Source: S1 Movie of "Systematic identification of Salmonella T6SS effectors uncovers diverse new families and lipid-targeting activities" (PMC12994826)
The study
The authors search about 10,000 Salmonella genomes for candidate T6SS effector proteins, and choose one, Tox-Act1, for study by expressing it in Escherichia coli and by other assays.

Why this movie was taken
To follow growth and shape of single cells. E. coli DH5α carries plasmid pBRA SP-Tox-Act1, in which Tox-Act1 has a signal peptide sending it to the periplasm and is under an arabinose-inducible promoter (P_BAD). Here the cells are on an LB agar pad with 0.2% D-glucose, which represses the promoter; a companion movie uses 0.2% L-arabinose, which induces it. Single panel, greyscale; it appears to be phase contrast (a phase 63x oil objective was used), with no fluorescent marker described. The printed clock (hh:mm) runs from 00:00 to 05:10 over 32 frames, about 10 min apart if evenly spaced (the methods state every 15 min for 16 h). Scale bar 5 µm.

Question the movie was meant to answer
How do cells carrying this plasmid grow and look over time under the repressing condition?

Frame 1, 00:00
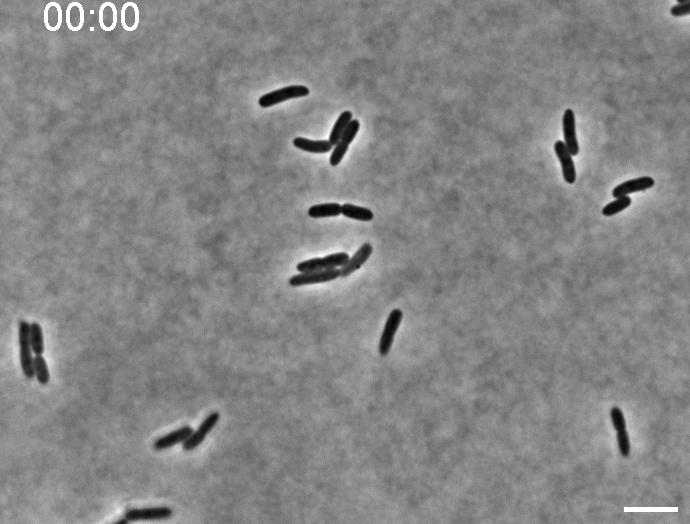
These are *E. coli* DH5α rods, each bounded by an inner membrane, a thin peptidoglycan wall in the periplasm and an outer membrane. A growing rod inserts new wall along its sides, then builds a septum at mid-cell, so it lengthens at constant width and splits in two. Each cell carries Tox-Act1 with a signal peptide that would export it to the periplasm, where wall and membrane surfaces are exposed. Glucose should keep P_BAD silent by lowering cAMP-CRP activation, while AraC without arabinose holds the promoter off. The movie therefore asks whether plasmid carriers grow and divide normally with the toxin gene repressed, as a baseline for the arabinose movie.

The population looks to be in active growth: most cells are smooth rods about 3–5 µm long and 1 µm wide, and several are constricted at mid-cell or lie end to end as probable new sisters. None is swollen, round or filamentous. Phase darkness reports dense cytoplasm, and most cells have it. One rod in a central cluster is distinctly paler, with a small dark spot, so it has probably lost cytoplasm and may be dead; its two neighbours are slightly pale. Leaky toxin expression or handling damage could explain this, and one frame cannot decide.

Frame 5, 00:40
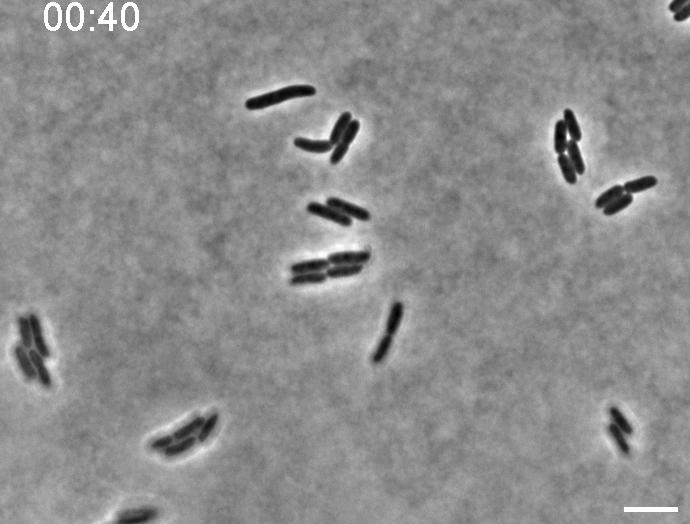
Most cells are growing and dividing, as expected if glucose keeps P_BAD nearly silent. Two isolated rods lengthen by about 40% at constant width; one has split, or nearly so, at mid-cell, while the other reaches about 6.5 µm without a clear constriction. Several pairs become clusters of three or four. Sisters first joined end to end slip alongside each other as they elongate, probably because their growth meets resistance from the pad.

The pale rod lost its remaining contrast by 00:20 and was almost gone by 00:30, so its envelope had failed and its cytoplasm leaked out. Its two neighbours divided and extended into its place, so their paleness did not mark dying cells. One lysis beside healthy growth suggests prior damage or rare leaky expression rather than a general toxic effect.

My earlier impression of active growth needs a qualifier: the trio with the curved rod stays dark and intact but barely lengthens. These cells may be in lag or dormant, and are not visibly lysing.

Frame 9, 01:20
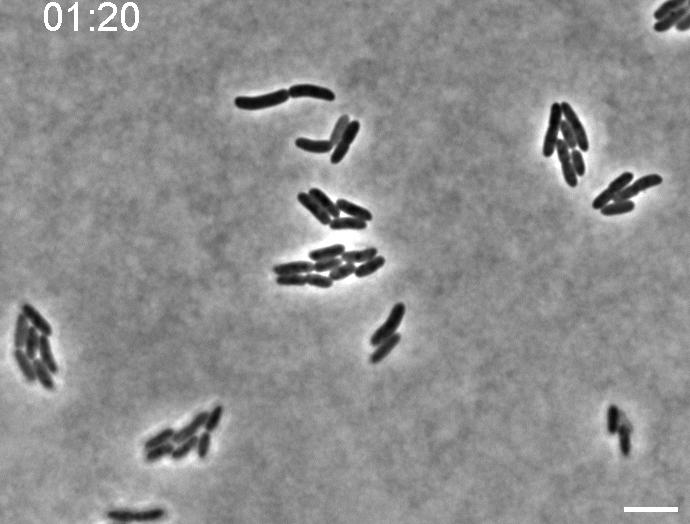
Most cells keep growing and dividing, so their wall synthesis and septation work normally under glucose. The central cluster goes from four to eight rods in 40 minutes, and the pair above it becomes four by 01:00. The long isolated rod also divides, showing a clear cleft by 01:10 and daughters of about 4–5 µm, so its division was late rather than blocked. The other isolated rod separates into two by 00:50, but only one daughter keeps elongating; its sister stays near 3.5 µm and turns paler, so it has probably arrested.

A minority is dying. In the slow trio, one straight rod pales at 01:00 but keeps its outline, suggesting that its membranes leaked while the wall still held its shape. This corrects my note that the trio was not lysing; its other two cells stay dark but barely grow. In the small lower-right pair, one rod also fades at 01:00 and is a shrunken remnant by 01:20, while the other divides normally by 01:10.

These scattered failures make leaky toxin expression in some cells more plausible, but damage or pre-existing poor health remains possible without a plasmid-free control.

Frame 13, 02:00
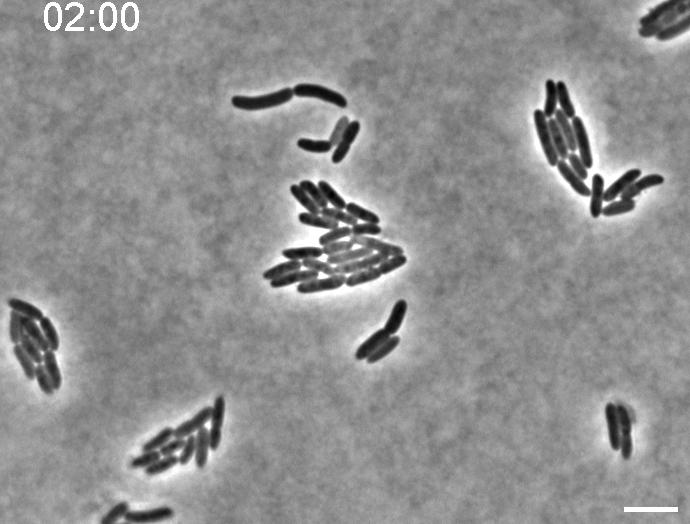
Cell growth and division dominate, and I see no completed new lysis, so repression appears sufficient for most cells. The upper central group goes from four to about eight rods in 40 minutes while the cluster below gains several. They touch by 01:30 as new cells push into the gap. On the right, a newly divided daughter swings sideways by 01:50, and its group meets its neighbour by 02:00.

Some rods inside the central cluster look pale, but they keep elongating. Crowding probably lowers their phase contrast, so paleness alone does not mark death. In the lower-left group, however, one rod that was dark and growing until 01:50 is wider and paler at 02:00, perhaps the start of leakage.

Growth rates remain uneven. The two long upper daughters lengthen only about 15%, and the dark pair in the trio barely changes. The small daughter below the central colony stays near 3.5 µm while its sister lengthens and constricts, which strengthens the case for its arrest. At lower right, the two survivors elongate and slide alongside each other beside the faint remnant, so that death did not stop its neighbours. The failures still look cell-specific, with their cause unresolved.

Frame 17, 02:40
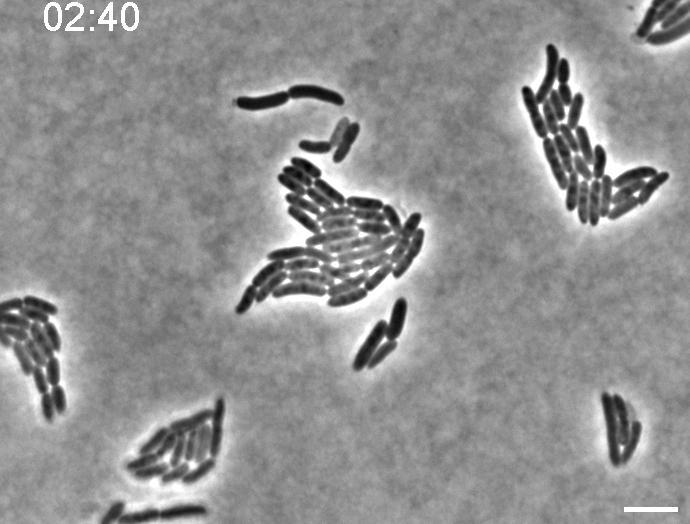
Growth and division still dominate, but further cells fail, so sporadic death continues under glucose. At the outer edge of the central colony, where its two groups meet, a rod-sized area loses contrast at 02:10 and leaves pale scraps by 02:20, so a cell probably lysed there. Two dark neighbours swing across that edge and keep elongating. The colony goes from about two dozen rods to well over thirty and closes most of its cleft. In the lower-left group, the fading rod is a pale, wide ghost by 02:20 that keeps its outline among dark neighbours.

The two long upper daughters stop lengthening at about 5 µm. At 02:20 the outer pole of the left one becomes blunt and ragged, with a small pale tag, and by 02:40 that cell has shortened by about 10% while staying dark; its sister keeps its length. The left cell's wall probably failed locally at the pole, with some loss of turgor but most cytoplasm retained. The trio's two dark rods also begin to pale before the colony reaches them, so they may be leaking slowly.

At lower right, one survivor divides and a daughter splays outward, while the other reaches about 6–7 µm without a clear constriction. Leaky toxin could cause these failures, but so could other stress.

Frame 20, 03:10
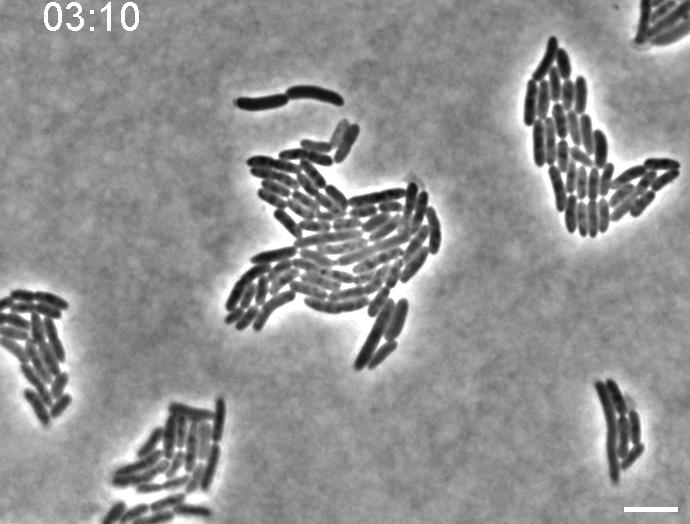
Growth and division continue under glucose with no clear new lysis, so most of these plasmid carriers still build wall and septa normally. The central colony reaches roughly fifty rods. Its two arms lengthen, and daughters at the lower tip swing from end-to-end to side-by-side as growth pushes them outward. By 03:10 the colony touches both the slow trio above and the small group below. The pale scraps of the lysed cell remain at its margin, beside dark, intact neighbours. In the right-hand colony, edge rods divide and swing into line with the rods beside them by 03:00.

At lower right, the undivided survivor lengthens from about 7 to 9 µm at constant width, so its wall synthesis outpaces septation. It is becoming filamentous, while its neighbours divide. A delayed septum from stress or leaky toxin could explain this.

The upper daughters stay dark without lengthening, and the left one, with its damaged pole, keeps shrinking slightly, so arrest now looks lasting. The trio's curved and straight dark rods go on paling, a trend that began before colony cells touched them, so slow leakage is more likely than crowding alone. In the small group below the colony, one rod has stayed near 4 µm since 02:40 and is losing contrast as the colony reaches it, perhaps another arrest.

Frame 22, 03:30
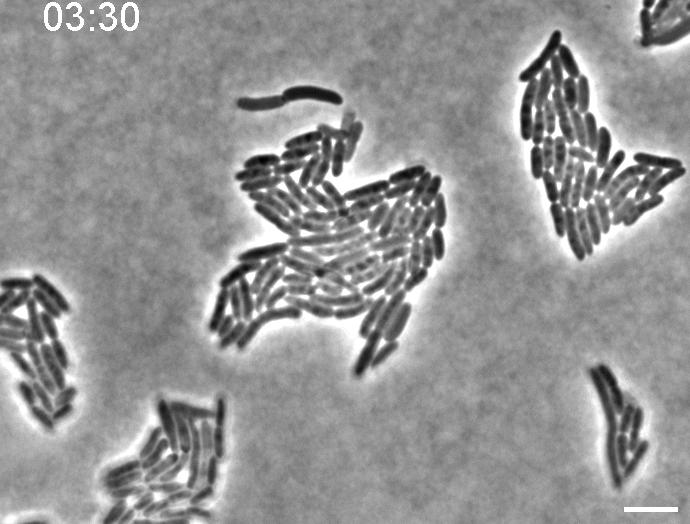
Envelope failure becomes overt in one of the two arrested upper daughters. The left one, whose outer pole broke at 02:20, is still dark at 03:20 but distinctly paler at 03:30, with its rod outline kept, so it probably lost cytoplasm through damaged membranes while its wall held. Its sister stays dark. Arrest and local pole damage thus preceded gross leakage by more than an hour in this cell. The formerly dark straight rod in the trio pales further as colony cells press against it; leakage was probably already under way, and contact may lower its contrast too.

Elsewhere growth and division continue. Rods in the central colony's upper arm divide and swing into new stacks, while small dark spots appear where rods meet in the interior, probably the first overlaps as crowding lifts cells out of the single layer. In the small group below, the non-growing rod is now wide and pale beside a dark, growing rod. The lower-right filament extends from about 9 to 11 µm without a clear cleft, so septation still lags. Glucose supports most cells, but late failures persist, with leaky toxin only one possible cause.

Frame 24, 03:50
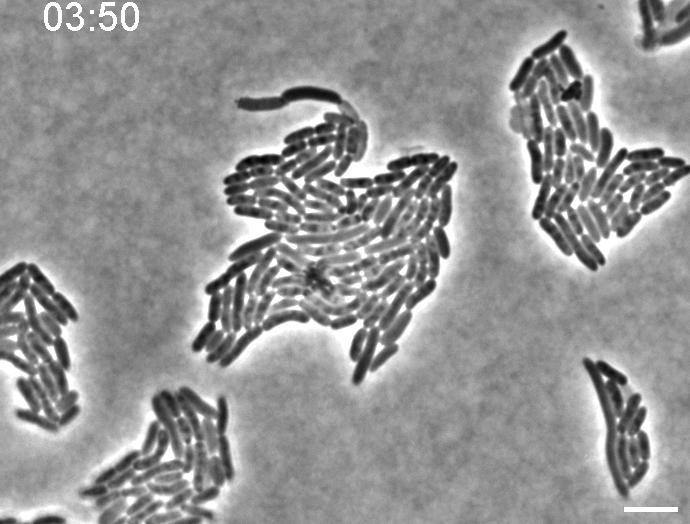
Growth pressure is now starting to push the central colony into a second layer. The small interior dark spot spreads into a patch of overlapping rods by 03:40 and widens by 03:50, so crowded cells there are probably tilting or stacking. The dark spot near the cleft instead resolves into short rods within the layer, so my overlap reading fails there. In the right-hand colony, a very dark clump near the top may be another lifted cell.

One edge cell of that colony dies differently: a rod dark at 03:30 is pale with a rounded bulge at 03:40, and by 03:50 a swollen pale body remains. Its wall probably failed locally, letting the membrane bulge before or as cytoplasm leaked. Leaky periplasmic toxin could do this, but so could spontaneous wall damage.

The pale upper daughter becomes ragged while its sister stays dark. The lower-right filament reaches about 13 µm without a clear cleft, though its neighbours divide.

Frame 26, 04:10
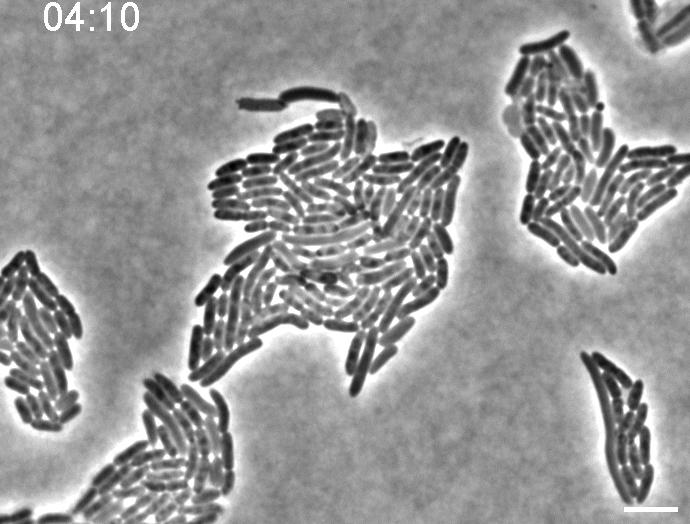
Growth still drives the colonies outward, but the crowded cells mostly settle back into one layer, which weakens my reading of a lasting second layer. In the central colony the overlap patch widens at 04:00, then largely resolves by 04:10 into rods lying in the plane, leaving one short, very dark cell and a few dark bits. Squeezed cells there probably tilt up briefly, then lie down as neighbours yield. A new dark spot where the two arms meet suggests stress shifting there as rods fill the cleft. The central colony's lower-left tip nearly reaches the colony below.

The dark clump in the right-hand colony has a different end. By 04:00 it is gone, and pale, grainy scraps with a small dark dot nearby persist in its place through 04:10 rather than a dark rod. That cell may have been lifted and then lysed, although a slide out of focus is possible.

The swollen pale body persists without regaining density, and the pale upper daughter stays ragged beside its dark, non-growing sister. The lower-right filament reaches about 14–15 µm without a clear cleft, so it keeps elongating while septation remains delayed.

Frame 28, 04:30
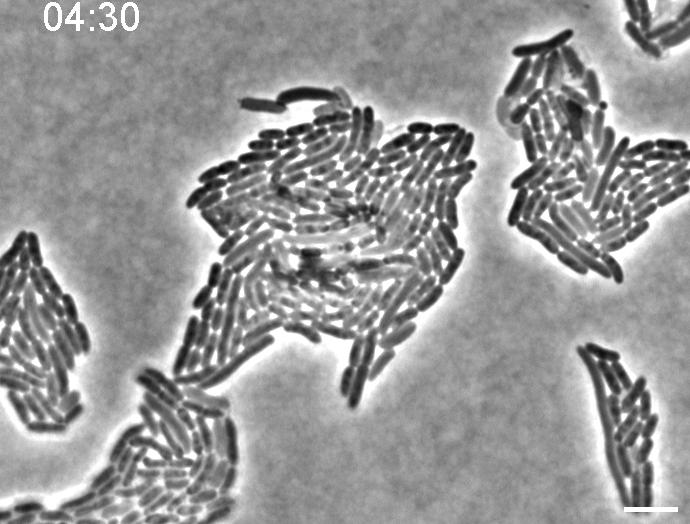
The central colony is again growing faster than its edges can spread, so crowded cells are probably buckling out of the layer. Dark overlap patches widen at the upper and lower interior sites through 04:20 and 04:30, and a mottled patch appears in the left arm by 04:30. In the right-hand colony, dark streaks at 04:20 become a compact clump by 04:30, probably stacked cells. My reading that crowded cells mostly settle back was premature: one patch relaxed, but overlap now returns and spreads.

Division continues at the margins, where many upper-edge rods are now only about 2–3 µm long. A wave of divisions could explain this, as could slower growth with division continuing. The central colony joins the one below, whose top cells turn sideways at the contact.

Another edge cell appears to fail. Near the top of the right-hand colony, a rod that was smooth and dark at 04:10 is paler and notched at 04:20, with faint scraps outside it, so its envelope has probably been breached. The swollen body stays pale, and the dark upper daughter stays arrested. The lower-right filament remains near 15 µm, so its elongation may be slowing, though the scale bar partly hides its end.

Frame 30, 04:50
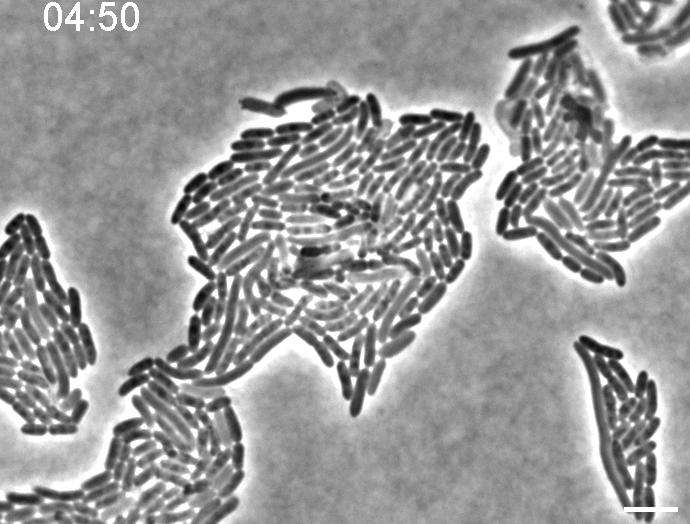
Colony growth is relieving crowding by sideways spread at the margin while keeping it high in the core. The left arm's mottled patch persists at 04:40, then flattens by 04:50 into rods in the plane as that margin moves outward, probably because edge cells have room to yield. Deep inside, the lower overlap shrinks to a very dark short cell beside a hazy patch, and the upper site keeps a few dark rods. So my claim that overlap was spreading holds only for the right-hand colony, whose clump broadens and blurs its neighbours, probably lifted out of focus.

Rods bend at the junction with the colony below, where growth probably loads them from both sides. The colony's leftmost edge rods are now about 2.5–4.5 µm, which fits unsynchronised growth and division.

Septation lags in more than one lineage. The lower-right filament bows and gains little length, without a clear cleft, while neighbours multiply, and a second long rod of about 9–10 µm now runs along the lower edge of the right-hand colony with no visible septum, beside short dividing rods. I see no clear new lysis; the swollen pale body and dark arrested daughter persist.

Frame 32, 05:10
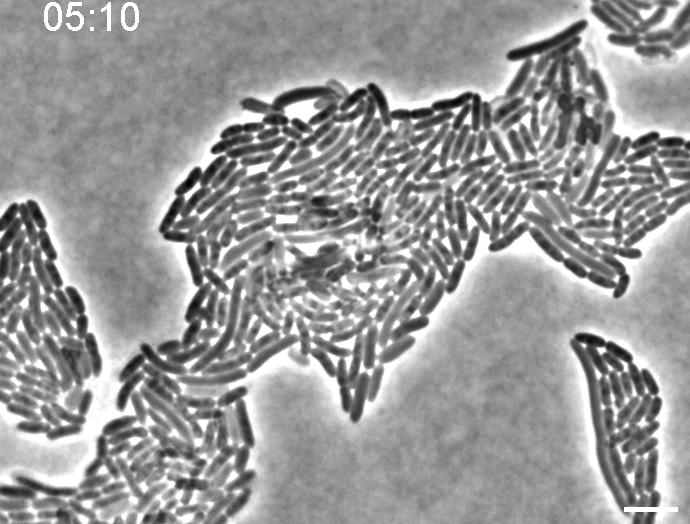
Growth now merges the central and right-hand colonies. The central colony's right edge reaches its neighbour at 05:00, and by 05:10 rods from both sides fill the gap as a broad, mixed-angle junction. The swollen pale body lay at this contact and is now flattened to a thin pale fold against dark rods, so the dead envelope gave little resistance.

My claim that overlap was spreading only in the right-hand colony no longer holds. The lower core patch rewidens, and a dark patch appears in the left colony by 05:10, so crowding probably lifts cells there too. The right-hand clump resolves into separate dark rods, supporting stacking rather than dying cells. Bright gaps open in the core, perhaps where cells lifted away.

A pale scrap appears at the central colony's lower notch, which was empty at 05:00, either a new lysis or an old ghost squeezed out. The dark upper daughter remains arrested, and the lower-right filament still lacks a clear cleft. The small daughter below the central colony is still about 3.5 µm and pale, having not divided in more than four hours.

Glucose therefore permits vigorous growth in most cells; without a plasmid-free control, the scattered deaths, arrests and filamentation cannot be assigned to toxin leakage.

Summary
*E. coli* rods elongate by inserting wall along their sides, then divide at mid-cell. Glucose should keep P_BAD nearly silent, so little Tox-Act1 should reach the periplasm. Most cells behaved accordingly: isolated rods and pairs at 00:00 became small clusters by 02:00 and crowded colonies by 03:30. The central group rose from about five viable cells to roughly fifty by 03:10, close to one doubling per hour. Daughters slid and swung alongside each other, keeping colonies mostly one cell thick. From about 03:40, crowded cores produced dark patches, probably tilted or stacked cells, which partly relaxed as margins spread. The central colony joined the one below by 04:30 and the right-hand one by 05:10.

A minority failed throughout. One pale rod vanished by about 00:30, others paled or lysed between 01:00 and 02:20, one swelled at 03:40–03:50, and a right-hand edge cell was breached at 04:20. Two upper daughters stopped growing around 02:10; one showed a broken pole at 02:20 and paled at 03:30. A daughter of the other isolated rod stayed near 3.5 µm from 00:50 to 05:10. A lower-right cell became a filament.

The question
The movie answers the descriptive question clearly: under glucose, most plasmid carriers grow exponentially or nearly so and divide as rods of ordinary width. The frames at 00:00, 02:00 and 03:30 show this best, before crowding obscures single cells; 05:10 shows that growth continues. Abnormal cells become a small fraction as the healthy ones multiply, but they are not negligible among founders: of about 25 cells at the start, at least five (the pale rod, the trio and one lower-right rod) founded no colony.

The companion arabinose movie shows the contrast: cells lengthen or divide briefly, most then pale or lyse, a few stay dark without growing, and no colonies form. Repression therefore makes a large difference. It is not shown to be complete: toxin level is not measured, and no plasmid-free or inactive-toxin control is shown. The minority here fails in forms also seen with arabinose (arrest while dark, pale rods that keep their outline, filamentation), which makes leakage plausible without separating it from background death.

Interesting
1. Two sister cells arrested together. One lost its pole's smooth outline and about 10% of its length while still dark, then lost density about 70 minutes later; the other stayed dark to 05:10. They may have inherited damage, or unusual toxin or plasmid levels, from their mother. I am confident of the arrest and the order, not the cause. Lineage tracking with a P_BAD reporter, a membrane-integrity dye and an inactive-toxin control would test this.

2. The lower-right filament passed about 15 µm without a clear cleft while close neighbours divided, and a second rod in the right-hand colony reached about 9–10 µm. With arabinose, one cell also grew past 15 µm before it suddenly paled at about 03:20. Blocked septation, perhaps through an SOS response or envelope stress, is possible. I am fairly sure of the filaments, though faint septa could be missed. FtsZ, DNA and SOS reporters, with a membrane stain, would separate these.

3. Dying cells took different forms: some kept a pale rod outline, one swelled and others left scraps. Membrane leakage and local wall failure may both occur. I am moderately sure the forms differ. Propidium iodide with a fluorescent D-amino acid wall label, imaged more often, would show which layer fails first.

